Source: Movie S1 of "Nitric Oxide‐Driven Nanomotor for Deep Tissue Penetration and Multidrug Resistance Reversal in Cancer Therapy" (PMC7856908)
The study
The authors build particles, which they call nanomotors, from heparin/folic acid, L-arginine and the anticancer drug doxorubicin (HFLA-DOX). Cells can turn L-arginine into nitric oxide, the intended driving gas. They test how the particles behave in drug-resistant cancer cells, tumour spheroids and mice.

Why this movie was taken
It is part of the basic description of the particles in a cellular environment. HFLA-DOX particles (about 50 nm by electron microscopy) are filmed with MCF-7/ADR cells, a drug-resistant cancer cell line, by confocal microscopy. Single panel. The colours are not explained for this movie; elsewhere in the paper's confocal uptake images red is the nanomotors (doxorubicin signal), green the cell membrane and blue the nucleus, but this may not apply here. The matching still figure is labelled 10 s, played at 32× speed; whether 10 s is real or playback time is unclear. No clock or scale bar is visible in the frames supplied.

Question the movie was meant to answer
How do the particles behave over time, in position and path, in the environment of these cells?

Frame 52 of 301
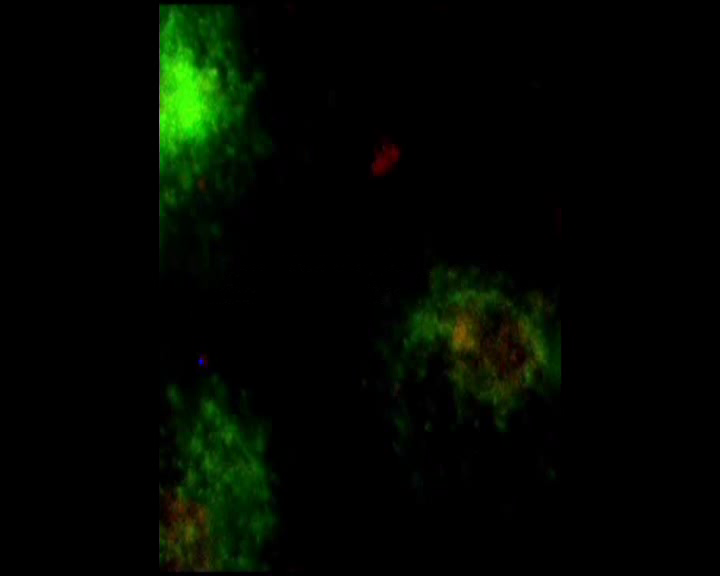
Drug-resistant MCF-7/ADR breast cancer cells share their medium with HFLA-DOX particles, and the movie asks whether these particles travel near the cells or merely jitter. The particles' fuel is L-arginine, which nitric oxide synthases in cells oxidise to citrulline and nitric oxide; the design idea is that this gas propels them. Folic acid may aid binding to folate receptors, and doxorubicin, which is naturally fluorescent, is the cargo. In resistant lines like this one, efflux pumps such as P-glycoprotein typically expel free doxorubicin, so delivery inside a particle could help retain it.

Assuming the paper's usual labelling, three cells or cell groups show ragged, patchy membrane signal. Two already carry doxorubicin signal: in one it forms a concentrated patch overlapping membrane signal, beside a dimmer central zone. Particles or released drug have therefore probably bound or entered, though one optical view cannot separate surface from interior. A doxorubicin-positive clump lies free between cells, far too large for one 50 nm particle, so probably an aggregate. A tiny doxorubicin spot near another cell carries a compact second signal, perhaps a tracking mark rather than a nucleus. One frame shows neither motion nor nitric oxide; it only sets starting positions.

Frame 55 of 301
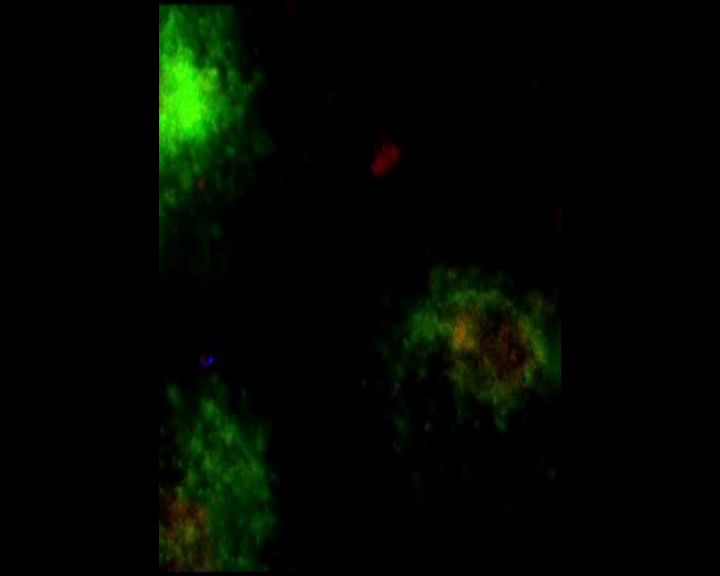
The marked HFLA-DOX particle, or small cluster, may have begun a short curved path in the medium beside a membrane-labelled cell. The compact second signal passes from one side of the doxorubicin spot, beneath it, to the opposite side, leaving a faint arc. A nucleus would not do this, so the earlier guess of a tracking mark gains support. The doxorubicin image itself is held unchanged while the mark moves, so the path rests on the mark alone.

An arc about as wide as the spot does not show propulsion. A freely suspended 50 nm particle is expected to diffuse micrometres within a second in water, and fluid flow could also carry it. Nitric oxide made from L-arginine might contribute, but neither gas nor enzyme activity is visible.

The cells, their doxorubicin signal and the free clump look the same, but because the fluorescence is not renewed in this interval, their stillness says nothing yet about uptake or drift of the field.

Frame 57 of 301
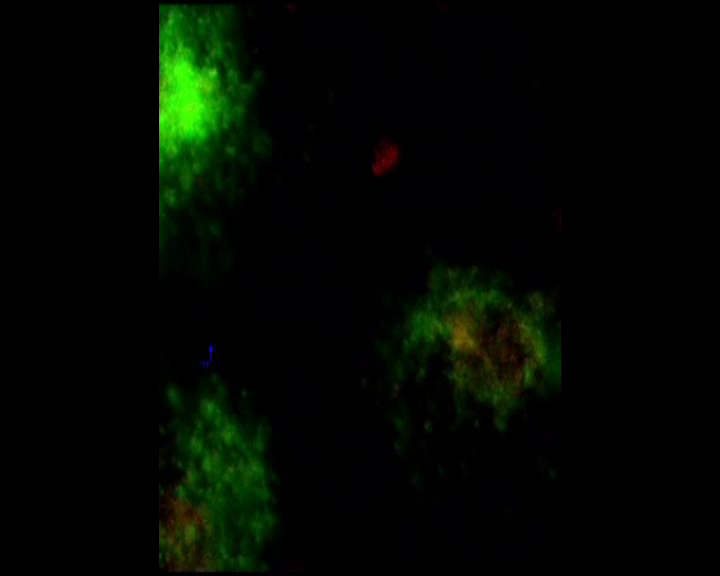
The tracked HFLA-DOX particle, or cluster, turns sharply and appears to move away from the nearby membrane-labelled cell, into the gap toward the brightest cell. The mark's head advances roughly two spot-widths while the earlier arc persists behind it, so the line is almost certainly an added track rather than a nucleus or fluorescent tail. The doxorubicin spot has disappeared from its old position, which fits the particle leaving, but none is clear at the head; it may be hidden by the mark, too dim or out of focus.

The straight stretch could simply join two sampled positions. Brownian rotation should reorient a free 50 nm particle in well under a millisecond, so a lone particle would struggle to hold a heading by self-propulsion; a larger aggregate, local flow or a nitric oxide gradient are alternatives this movie cannot separate.

The free clump and the cells' doxorubicin patches stay in place, so the field is not drifting.

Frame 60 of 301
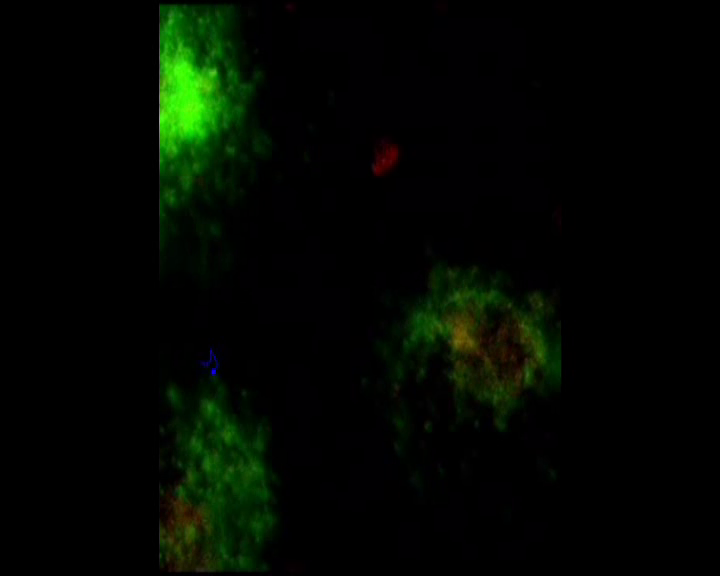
The tracked HFLA-DOX particle, or cluster, reverses direction and comes back toward the membrane-labelled cell it had just left, so the earlier outward run was not sustained. The mark's head drops back almost to the starting level, pauses, then steps again to the edge of that cell's patchy membrane signal, leaving a folded path with little net displacement. Contact or binding through folate receptors cannot be judged from this.

Such folding is what Brownian motion would produce, and it argues against steady local flow or a constant pull up a nitric oxide gradient. Propulsion with rapidly randomised heading would look similar, because it mainly raises the apparent diffusion rate; separating the two needs displacement statistics and particles without L-arginine. The pause may only mean that positions were sampled more slowly than the movie plays.

The fluorescence is not renewed during these steps, so the absence of a doxorubicin spot at the head neither supports nor contradicts the track, and the still cells and clump are uninformative here.

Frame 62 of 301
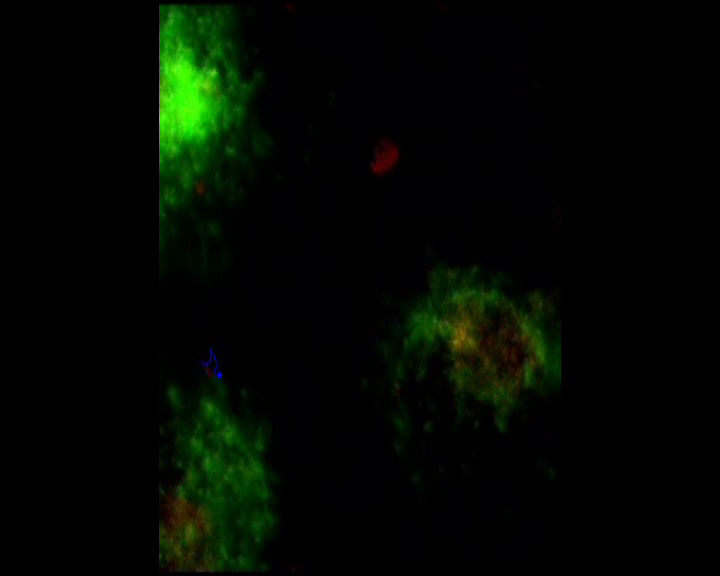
The tracked HFLA-DOX particle, or cluster, takes another short step, this time sideways along the edge of the membrane-labelled cell rather than into it. The mark's head shifts by about its own width, so the path still shows no lasting heading, which fits diffusion near a cell without excluding weak propulsion.

A dim doxorubicin spot is visible again, on the cell-facing side of the first arc and beside the head rather than under it. It may be the same particle returning to focus, with the track offset from or out of step with the fluorescence, or a second particle. This weakens my earlier reading that the spot vanished because the particle left, since axial motion or flickering brightness would also make it vanish.

A small doxorubicin spot at the lower margin of the brightest cell also becomes clearer, perhaps a particle moving into focus, but this brief brightening is not evidence of uptake. The large intracellular patches and free clump stay in place.

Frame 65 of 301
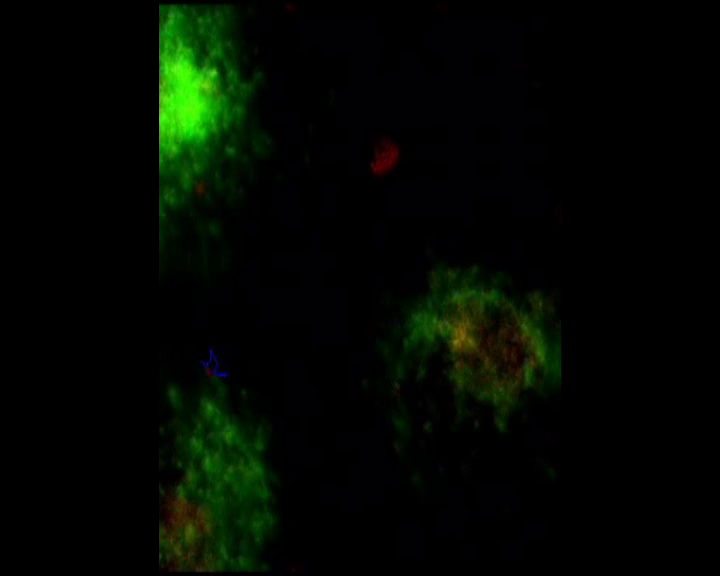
The tracked HFLA-DOX particle, or cluster, makes another short sideways step past the upper margin of the membrane-labelled cell, toward the open gap between cells. The mark's head moves by about its own width, pauses, then is no longer distinct at the end of the drawn line, so its latest position is less certain. Two successive steps in roughly the same direction are common in a random walk and do not demonstrate nitric oxide-driven propulsion.

The dim doxorubicin spot stays beside the first arc while the head moves away, but the fluorescence is not renewed in this interval whereas the track is. The growing separation is therefore no evidence for a second, attached particle: the spot lies close to where the mark stood one step before it reappeared, which fits a track running ahead of the fluorescence.

For the same reason the unchanged doxorubicin patches and free clump cannot yet speak to uptake or field drift over these frames.

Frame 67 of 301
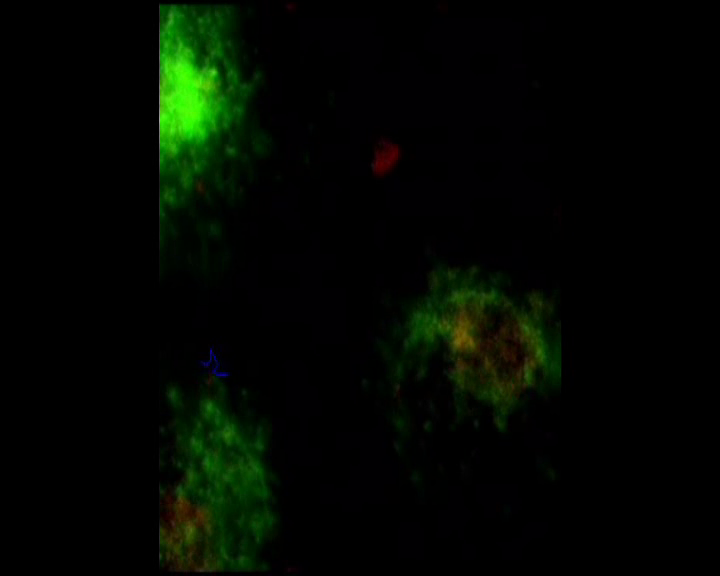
The tracked HFLA-DOX particle, or cluster, shows no clear new step in the drawn path, which keeps its shape and endpoint at the upper margin of the membrane-labelled cell. This could be a pause or simply the wait for the next sampled position, so it says nothing about whether nitric oxide production has slowed.

The fluorescence itself does change: in the newly refreshed image the dim doxorubicin spot beside the path is somewhat fainter and lies about its own width nearer the cell. It stands well above the dark medium, so it is a real object, and a shift of this size fits a diffusing or loosely tethered particle. Approach to the membrane is not the same as binding or uptake, neither of which can be claimed.

The free clump stays in place with a slightly altered outline, perhaps from rocking of a loosely held aggregate or fluctuating signal. The doxorubicin patches in the cells vary slightly in brightness without redistributing, so there is no evidence of drug release or efflux.

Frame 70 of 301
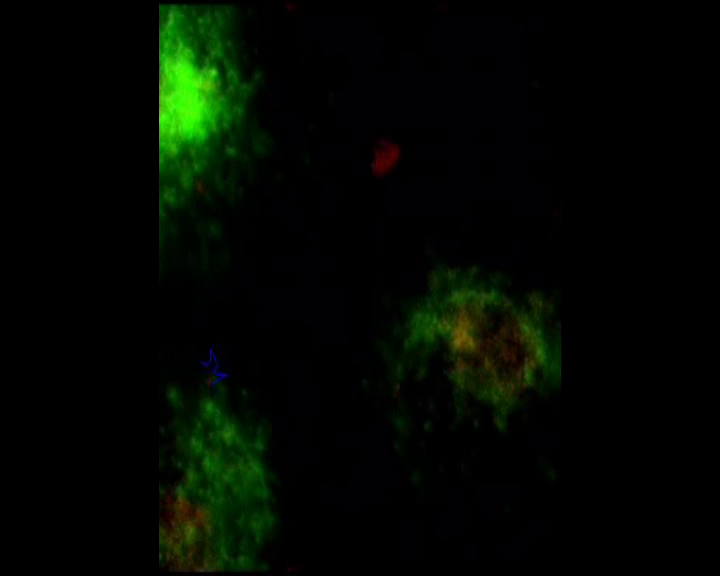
The tracked HFLA-DOX particle, or cluster, doubles back from the open gap and moves toward the membrane-labelled cell, cancelling most of its last two sideways steps. The mark reappears about two of its own widths away, just outside the patchy membrane signal, holds there briefly, then vanishes while its line remains. Reversal after a short run fits a random walk; any nitric oxide thrust is not holding a direction. Repeated return to one small area could also reflect loose tethering or crowding near the cell surface, but the path is still too short to tell.

The mark now lands beside the dim doxorubicin spot, which the preceding fluorescence image had already placed nearer the cell. Spot and track therefore report much the same step, so the spot is probably the tracked particle. Proximity to the membrane does not show binding or entry.

The fluorescence is not renewed after that image, so the cells' doxorubicin patches and the free clump add nothing new.

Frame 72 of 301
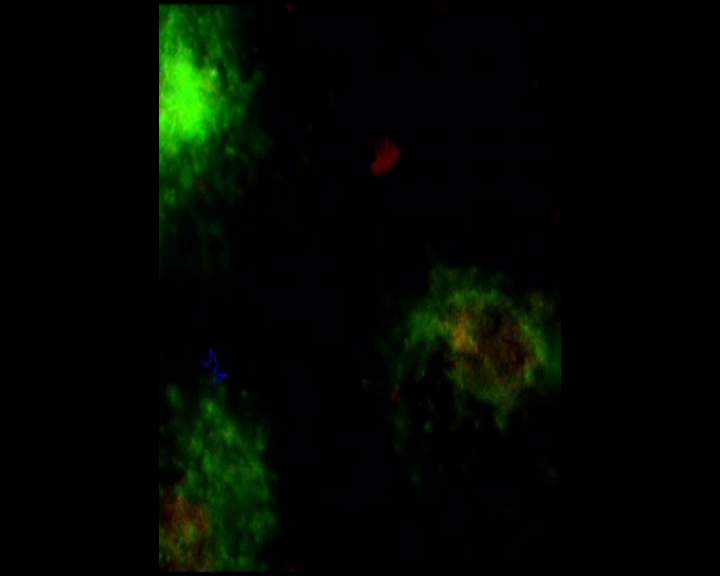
The tracked HFLA-DOX particle, or cluster, shows no new step: the drawn path keeps its shape and still ends just outside the membrane-labelled cell. The dim doxorubicin spot beside that end has faded almost completely, and no matching spot appears in the nearby gap or on the cell's edge. Movement out of the focal plane is the likeliest cause, since a freely diffusing 50 nm particle should cross a thin confocal section in well under a second, but flicker of so weak a signal would look the same. The loss therefore does not show entry into the cell or drug release, and it leaves open whether this spot was the tracked particle.

At the gap-facing margin of the doxorubicin-positive cell opposite, a small doxorubicin spot becomes clearer and may shift by about its own width. It is probably another particle or cluster jittering or coming into focus. The larger doxorubicin patches and the free clump stay in place, so the field is not drifting.

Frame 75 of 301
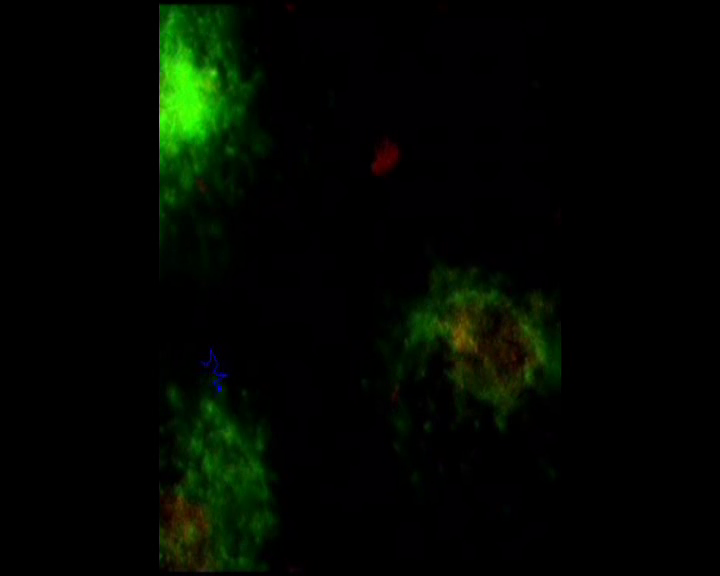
The tracked HFLA-DOX particle, or cluster, moves one short step closer to the membrane-labelled cell, reaching the faint outer fringe of its patchy membrane signal. The drawn path holds still at first, then the mark reappears about its own width or a little more beyond the old endpoint. The hold coincides with the loss of the doxorubicin spot, so the tracker probably had no particle in focus to follow; the particle need not have paused.

The path now ends several mark-widths from its start, on the cell side, so the near-zero net displacement I described earlier no longer holds. A random walk also drifts from its origin by chance, and one step cannot distinguish that from attraction up a nitric oxide gradient. Overlap with the fringe in one optical view does not show folate-receptor binding or uptake.

The fluorescence is not renewed within these frames, so the new position cannot be checked against a doxorubicin spot, and the still cells and clump say nothing further.

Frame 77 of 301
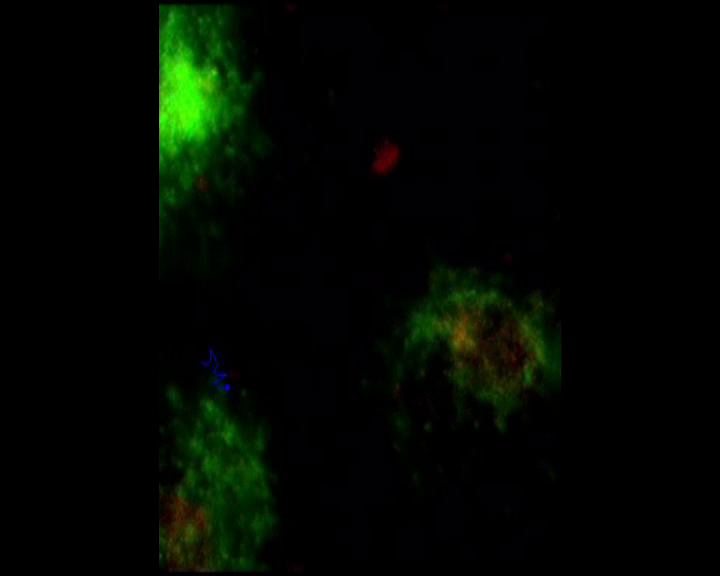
The tracked HFLA-DOX particle, or cluster, turns sideways and skirts the membrane-labelled cell instead of continuing into it: the mark's head moves a little over its own width toward the open gap, at almost the same distance from the cell. The last approach was therefore not sustained, which fits a random walk better than a steady pull up a nitric oxide gradient, though weak, rapidly reorienting propulsion remains possible.

A faint doxorubicin spot now appears on the gap-facing side of the path, near the head but not under it. Earlier spots lay on the other side, so a fixed offset between track and fluorescence no longer explains the mismatch; a timing lag or a different particle could.

Another dim spot appears in the medium just above the doxorubicin-positive cell opposite, probably a particle or cluster diffusing into focus. The free clump and the cells' doxorubicin patches hold their positions, giving no sign of new uptake.

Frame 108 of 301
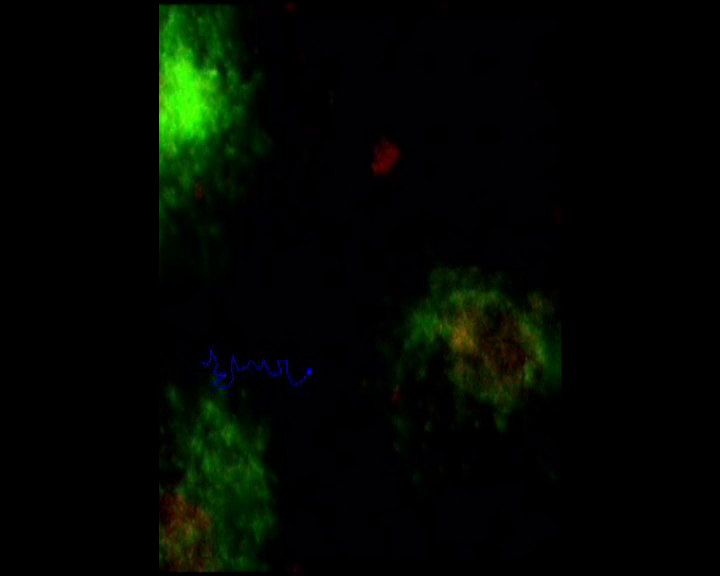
The tracked HFLA-DOX particle, or cluster, now leaves the membrane-labelled cell and crosses the open gap toward the doxorubicin-positive cell opposite, covering less than half of it. The mark advances roughly a dozen of its own widths, zigzagging crosswise while nearly always progressing along the gap. This corrects my view that the path lacks a lasting heading: sustained drift is now superimposed on jitter.

Local flow plus diffusion would produce this, as might propulsion biased by nitric oxide; a chance run of steps remains possible. Another dim doxorubicin spot above the opposite cell seems to drift the same way before disappearing, which mildly favours flow. The stationary free clump excludes stage drift, but if stuck down it cannot exclude fluid movement.

Early in the run a doxorubicin spot appears right beside the mark, strengthening the link between track and particle, though later positions lack a clear match. The cells' doxorubicin patches do not redistribute, so no new uptake is evident.

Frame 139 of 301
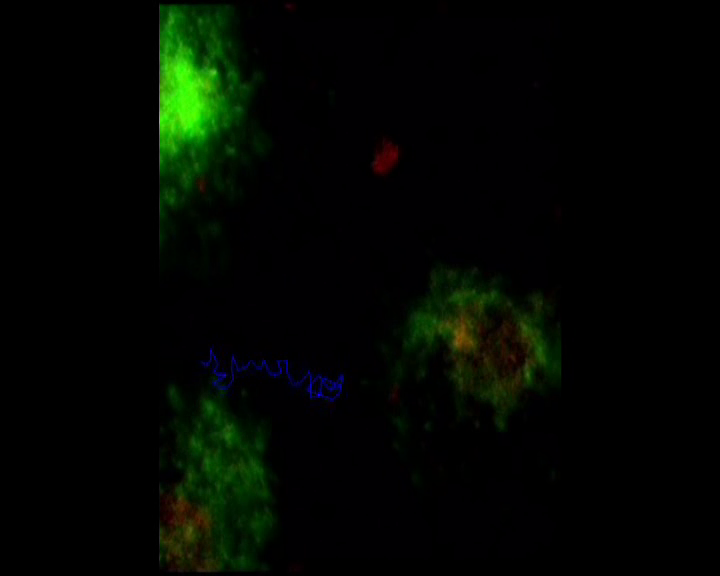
The tracked HFLA-DOX particle, or cluster, stops making steady progress across the gap and begins looping within a small area of medium, still short of the doxorubicin-positive cell opposite. It first swings crosswise and steps onward, then doubles back and circles over its own path. Its net advance is only about five mark-widths, roughly a third of that in the previous interval.

This weakens my flow reading, because steady flow should have kept carrying it. A dim doxorubicin spot beside the brightest cell also holds its place for much of the interval, though it may be stuck down. A random walk can produce both a chance run and this looping. Rapidly reorienting nitric oxide propulsion, changing flow or brief trapping also remain possible.

A doxorubicin spot twice appears within the looped region and fades between, strengthening the link between track and particle; the fading probably reflects motion through focus. The free clump and the cells' doxorubicin patches do not redistribute.

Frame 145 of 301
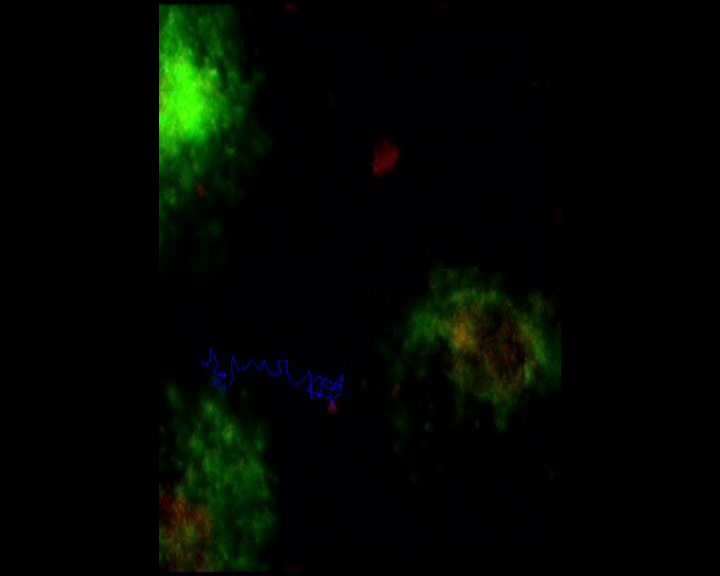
The tracked HFLA-DOX particle, or cluster, leaves its looping area by a short crosswise step, moving neither toward the doxorubicin-positive cell opposite nor back to its starting cell. A distinct doxorubicin spot appears just outside the loops, and the mark then lands on it and joins it to the path. This is the clearest match between track and particle so far, and it supports a timing lag as the cause of at least some earlier mismatches. The spot then holds still, but the fluorescence seems to update only once here, so this need not be a real pause.

The sudden brightening probably reflects movement into focus. A sideways exit fits a random walk, and rapidly reorienting nitric oxide propulsion would look the same. Small spots at the brightest cell and the opposite cell's margin shift slightly in different directions, which gives no support for shared flow. The large doxorubicin patches and free clump stay in place, with no sign of new uptake.

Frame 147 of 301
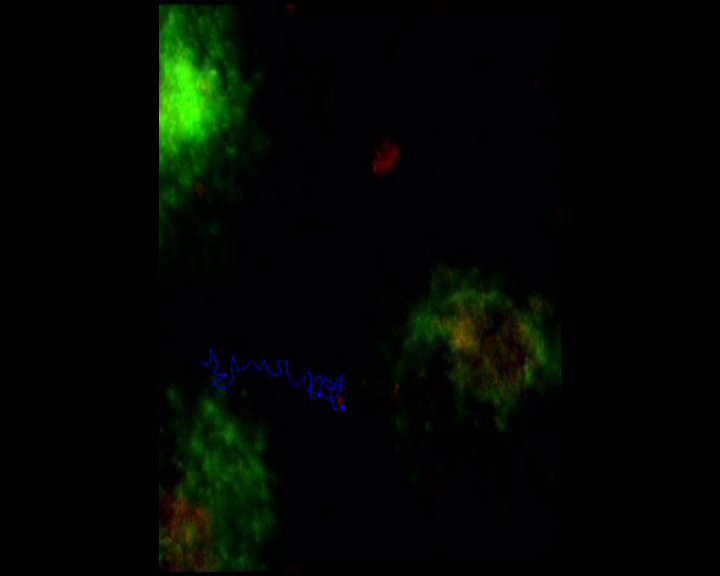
The tracked HFLA-DOX particle, or cluster, takes a short step toward the doxorubicin-positive cell opposite, and this time the fluorescence itself moves. The doxorubicin spot leaves its last position and reappears about its own width further across the gap, while the mark advances a similar distance and ends right beside it. Two successive matches make it likely that this part of the path follows a real particle, though the small remaining offset limits how precisely its steps can be read.

A step this short, after a crosswise one, fits Brownian motion in the medium. Nitric oxide thrust could add to it, but a single displacement cannot show that. The spot dims slightly, which probably reflects a change in focus rather than drug release.

The spot at the opposite cell's margin shifts far less, and the one at the brightest cell barely moves; both may be attached, so they cannot rule out local flow. The free clump and the cells' larger doxorubicin patches stay in place, with no sign of new uptake.

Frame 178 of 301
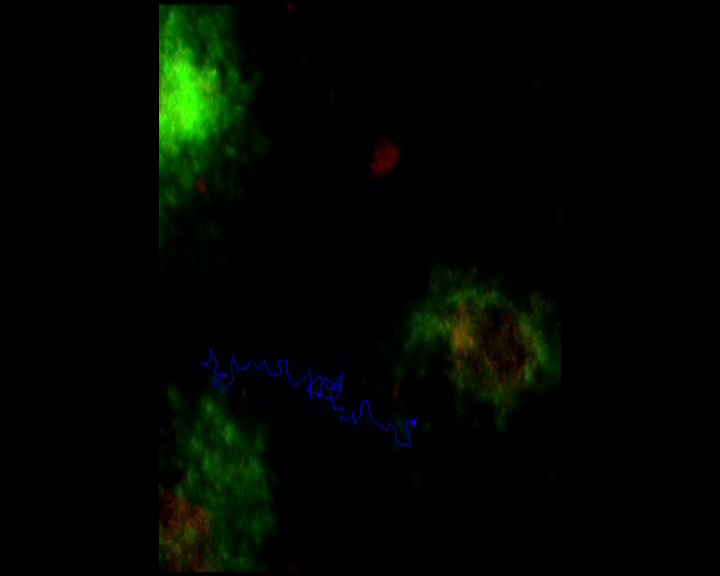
The tracked HFLA-DOX particle, or cluster, resumes progress in the direction of its first long run and crosses the rest of the gap to the faint outer membrane specks below the doxorubicin-positive cell opposite. After two short steps it advances in longer, zigzagging ones, gaining roughly eleven mark-widths. It then swings away from the cell body, back toward it over two steps, and finally sideways, past it.

This second run weakens my leaning toward an unbiased random walk: the looping now looks like an interruption of a drift. Slow or uneven flow with diffusion, or biased nitric oxide propulsion, would fit, and chance remains possible. Much of the path slants past the cell body rather than turning into it, so a simple pull up a gradient from that cell is not well supported.

The doxorubicin spot follows the first step, then is lost, probably out of focus, so most of this run rests on the mark alone. The margin spot, the free clump and the cells' doxorubicin patches stay in place, so neither uptake nor binding is shown.

